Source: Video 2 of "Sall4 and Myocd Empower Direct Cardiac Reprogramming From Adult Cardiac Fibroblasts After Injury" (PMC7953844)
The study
The authors isolate cardiac fibroblasts from the infarcted hearts of adult mice, add transcription factor genes with viruses (doxycycline-inducible lentiviral system), and test which combinations turn the fibroblasts into cardiomyocyte-like cells in culture.

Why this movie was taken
It belongs to the comparison of factor combinations. From the order in which the text cites the movies, the treatment is most likely Gata4, Mef2c and Tbx5 plus Sall4; the file has no descriptive caption, so this is not certain. The red signal is most likely mCherry driven by the cardiomyocyte promoter Myh6, so red marks cells that have switched this promoter on; it is not a calcium or voltage sensor. Single panel, live widefield fluorescence of cultured cells. The frame interval and the exact day after induction are not stated for this movie. No clock is printed. Scale bar 100 µm.

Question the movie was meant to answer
Do the red cells show any spontaneous movement, and if so, which cells, how strongly and with what rhythm?

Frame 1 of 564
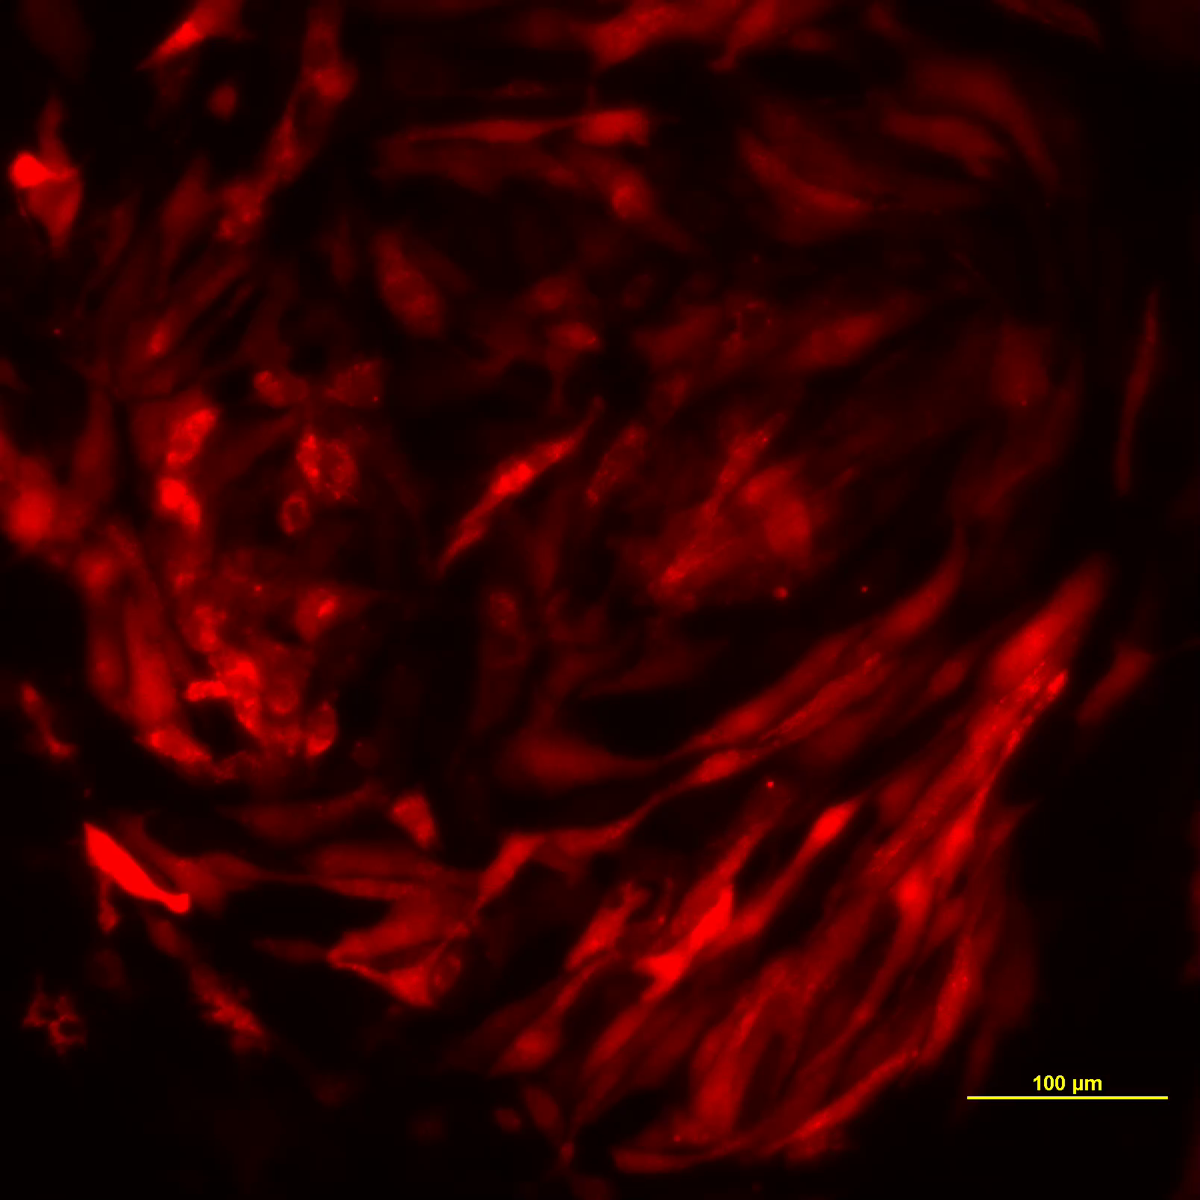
These are cardiac fibroblasts from infarcted adult mouse hearts that are being pushed toward a cardiomyocyte identity, most likely by Gata4, Mef2c, Tbx5 and Sall4. Such factors open and activate cardiac genes. One of these is Myh6, which encodes a myosin heavy chain that drives contraction, and its promoter probably controls the mCherry seen here. Many cells have switched that promoter on, but to very different degrees, as their uneven brightness shows; cell thickness and overlap also contribute.

The reporter-positive cells form a dense, roughly rounded patch. Along its lower right side, long spindle-shaped cells lie parallel in bundles, a geometry that would let their forces add up if they contract. On the left, shorter, rounder cells crowd together, some granular or ring-like with dim centres, perhaps vacuolated or stressed.

Promoter activity alone does not make a cell beat. In cardiomyocytes, a membrane depolarization triggers calcium release, calcium lets myosin pull on actin within sarcomeres, and gap junctions spread the excitation to neighbours. None of this machinery is resolved here, and one still frame cannot show contraction. The coming frames test it mechanically: repeated shortening and relaxation would indicate working contractile machinery, and shared timing would suggest electrical coupling or passive pulling between neighbours.

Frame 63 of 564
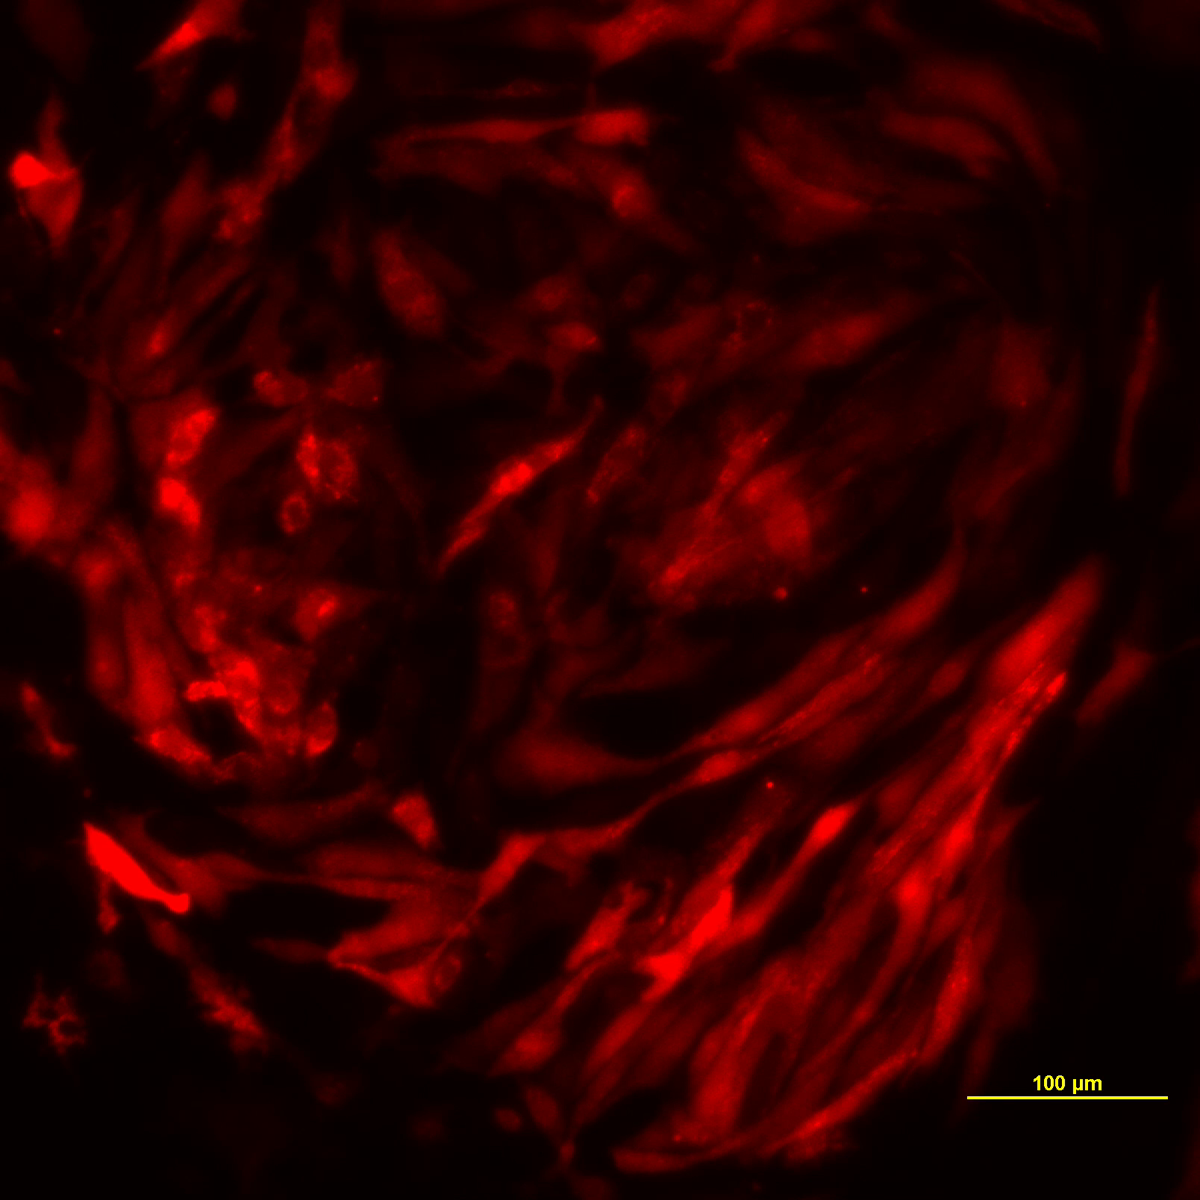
The upper end of the parallel bundle makes a first weak pull by frame 63. The patch rests until frame 55; from frame 56 the blunt end of the broad cell sits about 1 µm further in along the bundle's own axis. The displacement fades with depth and is slightly opposite at the far end. That is the pattern of shortening, and it lies well above the roughly 0.1 µm scatter seen at rest. The central cells and the crowded, rounder cells on the left stay in place, so stage drift does not explain it.

A movement along the cells' long axis fits myosin pulling on actin in aligned cells, probably after a rise in calcium, though the reporter shows neither. Passive pulling by a cell just outside the bundle would look similar. The file shows each picture for about nine frames, so frames 56 to 63 are a single moment and say nothing about how long the pull lasts. Steady reporter brightness adds nothing, because mCherry turns over far too slowly to follow a beat.

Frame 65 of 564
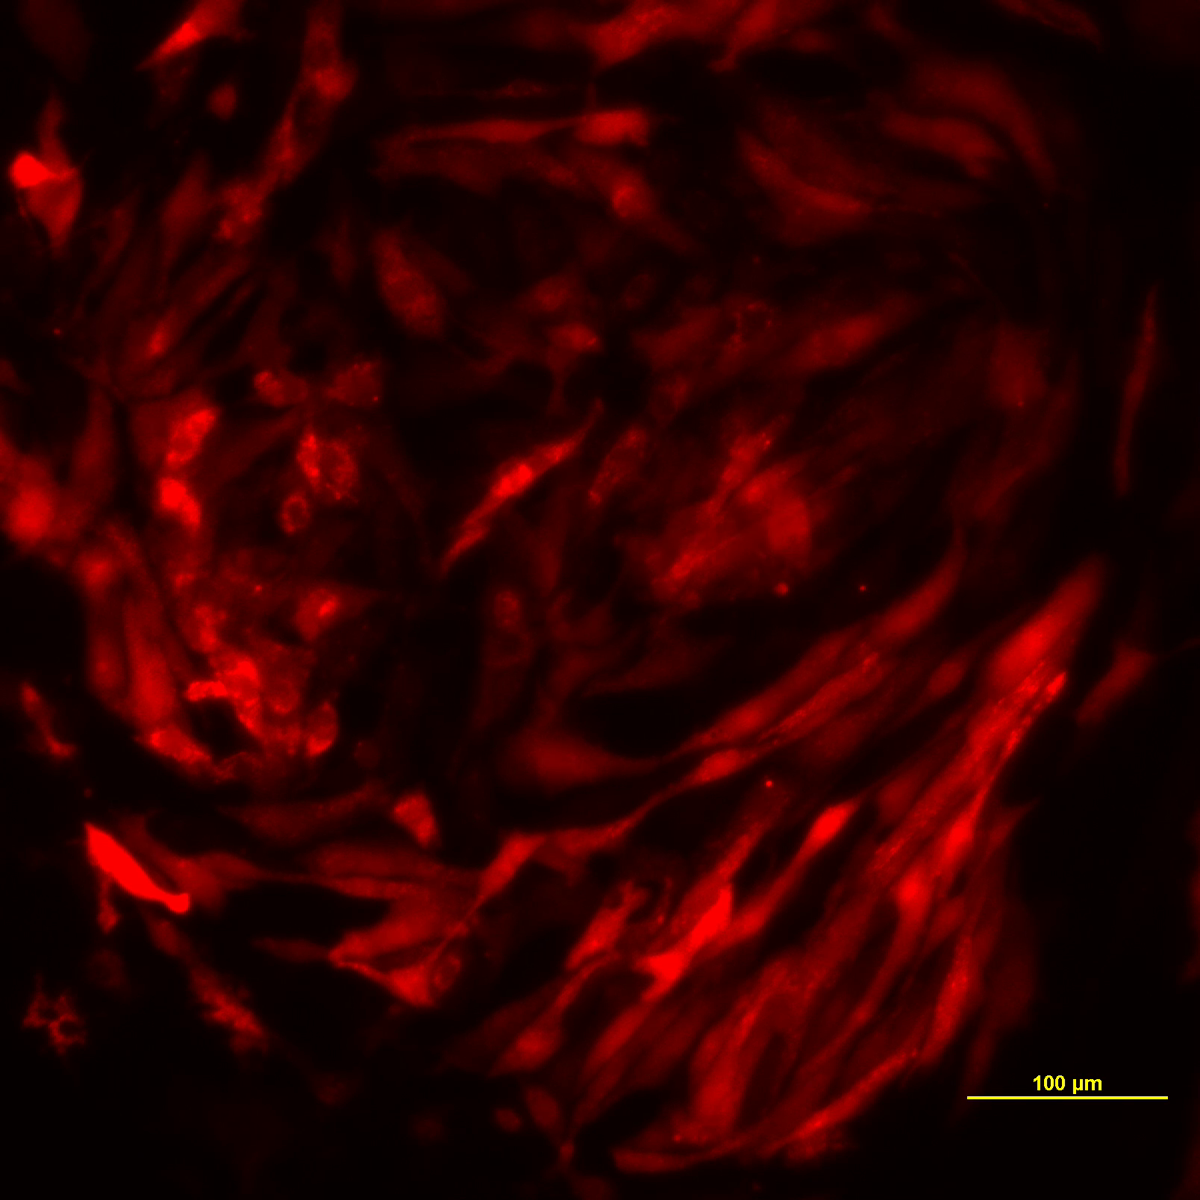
A clear contraction pulls the middle of the patch together at frame 65. The granular central cell and the dim cells below and to its left move about 2 µm up and toward the upper right, while the dim cells in the upper right move about 2 µm the opposite way. The two sides converge on the elongated cells lying between them. The vesicle-like spot at the granular cell's lower edge is carried about 2.5 µm toward it. The crowded left-hand cells stay within a few tenths of a micrometre, so stage drift or a whole-field focus change cannot explain this.

Movement from two sides toward one focus, completed between one picture and the next, is what a muscle-like twitch produces, and it is too abrupt for crawling. Probably calcium has risen in the dim elongated cells between the two sides, and attached neighbours are dragged in. The blunt end of the bundle, already drawn in, is pulled slightly further. The brightest Myh6 reporter signal does not mark the place that moves most. Relaxation has yet to be seen.

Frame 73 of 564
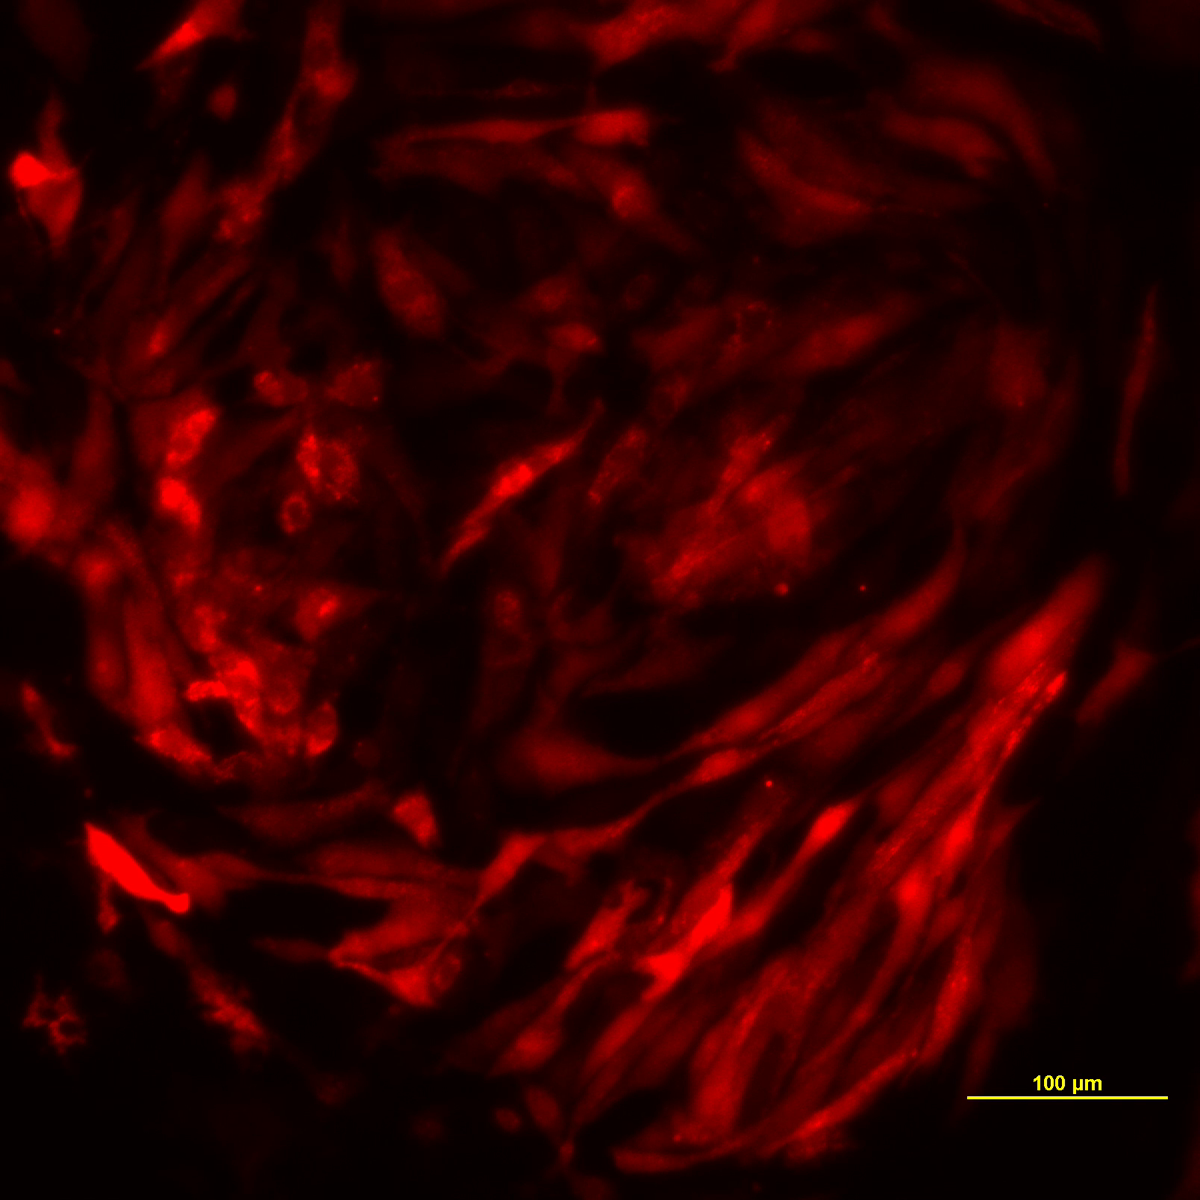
The central cells are still in their contracted position at frame 73, with the granular cell, the vesicle-like spot and the opposing upper-right cells all drawn toward the focus between them. This says nothing about how long they hold tension, because the file shows the same picture from frame 65 to frame 74. The cells were caught once, at or near the peak of the pull, and the recovery phase has not been sampled yet.

The twitch reading is therefore neither weakened nor confirmed here. In a cardiomyocyte, relaxation would follow as calcium is pumped back into its stores and out of the cell and myosin releases actin. Slow calcium clearance, sustained fibroblast-type tension or an adhesion slip would each leave the cells displaced in the next picture; a twitch would not. The blunt end of the parallel bundle is also still drawn in, while the crowded left-hand cells have not moved.

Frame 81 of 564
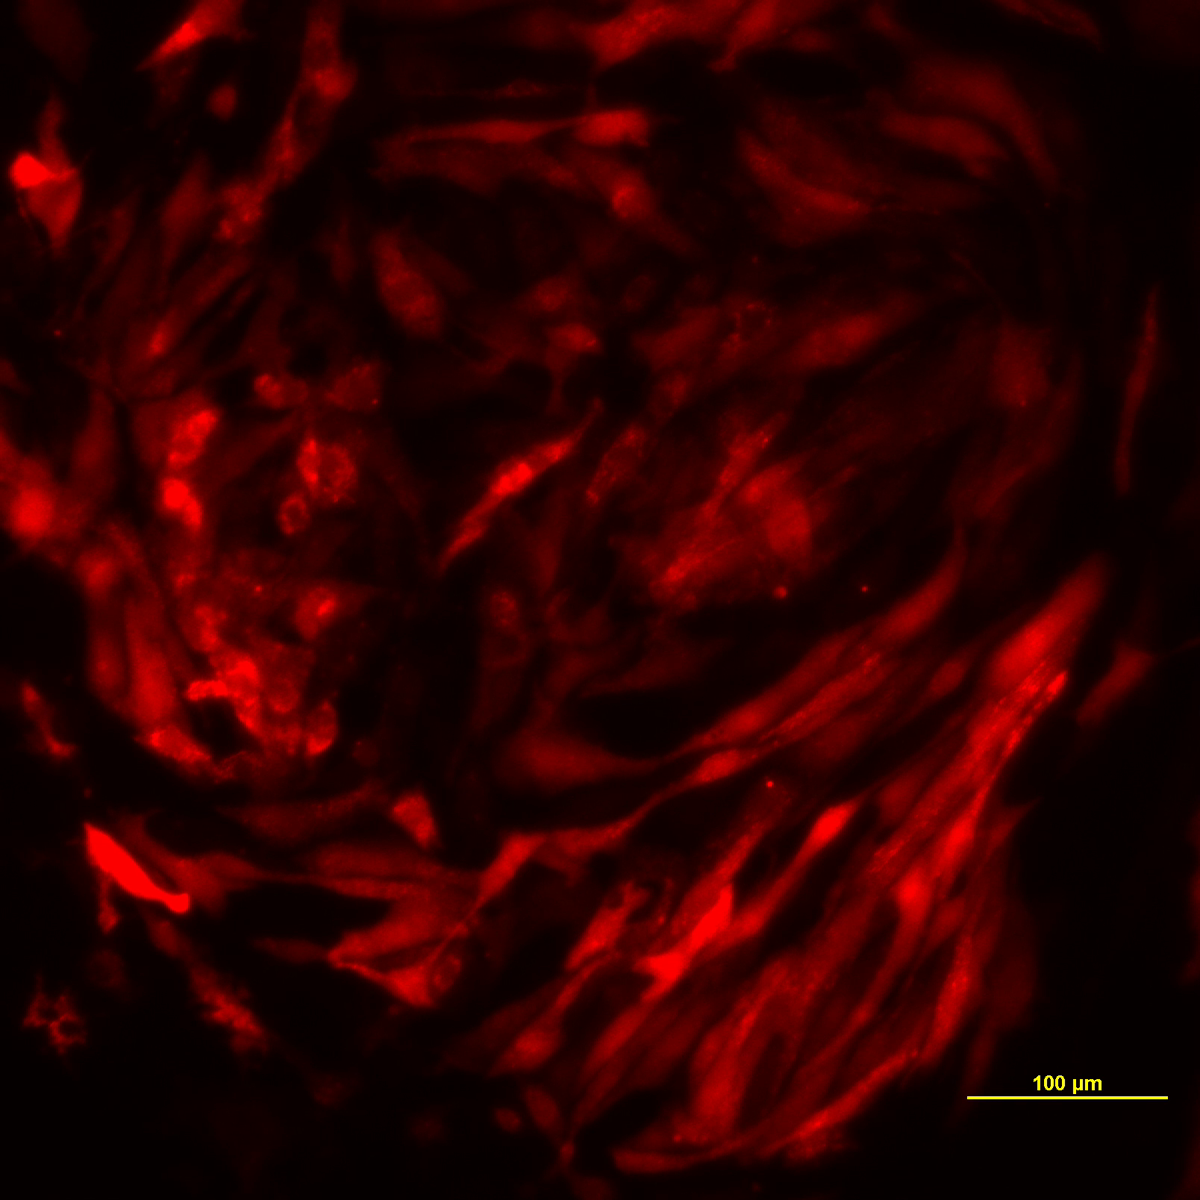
The central cells relax while the crowded left-hand cells contract, both seen from frame 75 and unchanged at frame 81. The vesicle-like spot returns most of the way, to about 0.8 µm from rest, and the granular cell, the upper-right cells and the blunt end of the bundle recoil almost completely. That recovery makes the shift at frame 65 a genuine contraction and relaxation cycle rather than an adhesion slip.

On the left, the large granular ring-shaped cell is pulled about 2 µm down toward the dense cluster, and cells at the left margin shift about 1 µm. They had barely moved while the centre was contracted, so they are not simply dragged by it; they pull one picture later, as their neighbours let go. Delayed activation through gap junctions would give this order, probably slowly because conduction through partly reprogrammed cells is poor. Stretch from the central pull, or an independent pacemaker on the left, could also do it, and this movie reports no voltage or calcium.

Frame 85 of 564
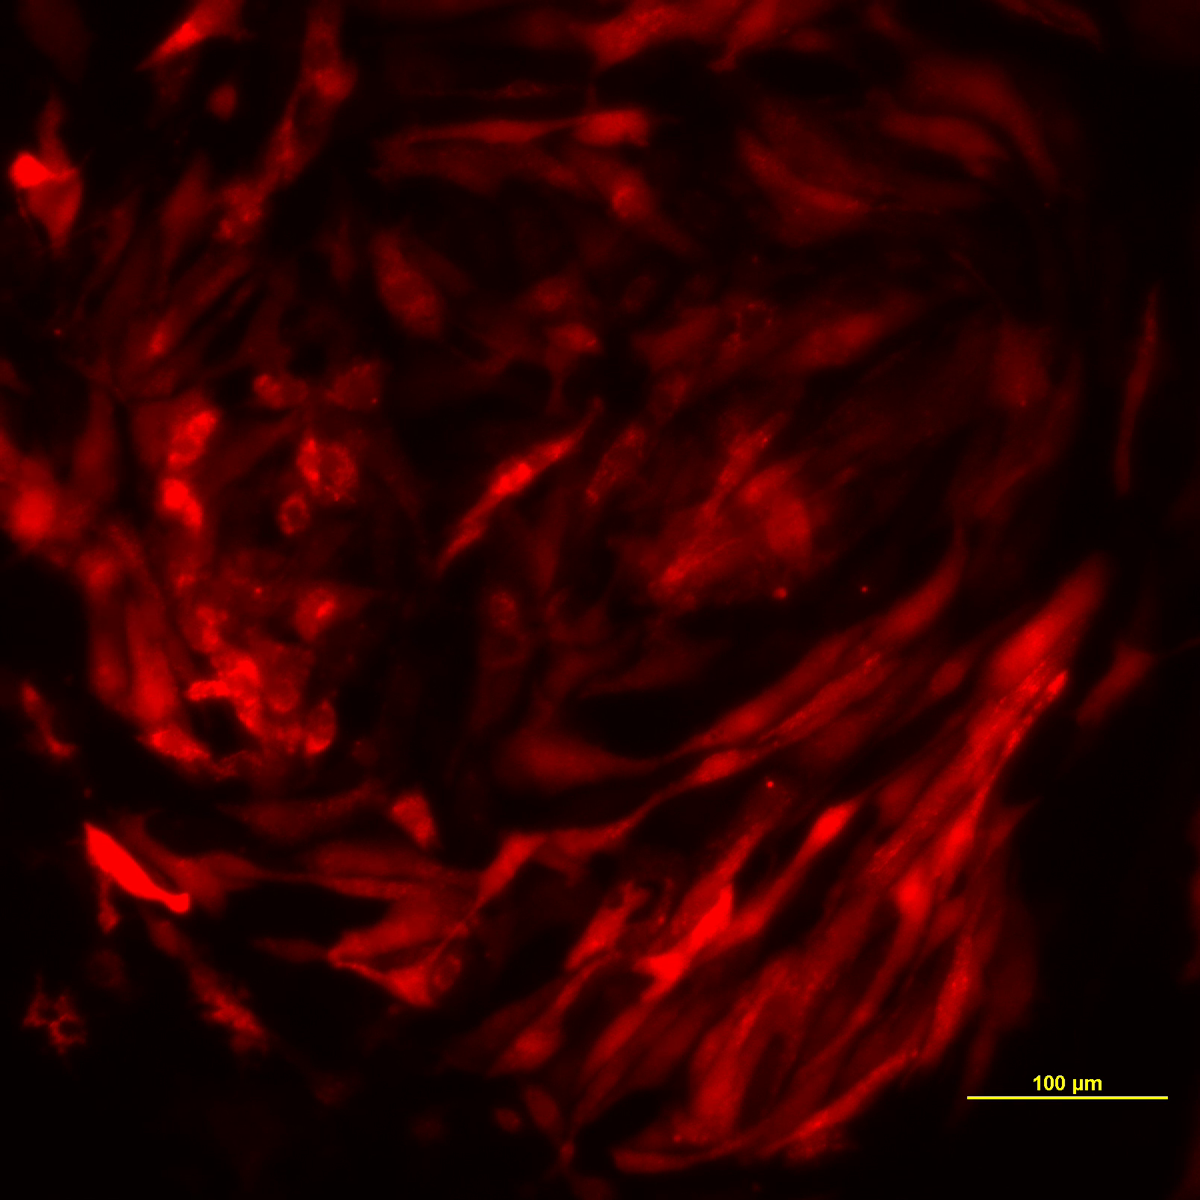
The contraction moves on within the left-hand group by frame 84, while the central cells are back at rest. The granular ring-shaped cell is already easing, from about 2.2 to 1.6 µm of displacement. Cells lower down are now drawn in: the small bright spot above the dense cluster moves about 1.2 µm toward it, the dense cluster shifts about 0.7 µm inward from the left margin, and cells at the margin move about 1 µm toward the middle of the group. These movements converge from several sides, which a focus change or movement of a single vesicle would not produce.

The left-hand cells therefore behave as their own contractile group, probably with calcium-driven shortening that starts among the upper cells and reaches the lower ones a picture later. The parallel bundle has relaxed too. Together with the earlier central pull, the patch contracts region by region rather than all at once, which would be expected if excitation spreads slowly or if separate pacemakers act.

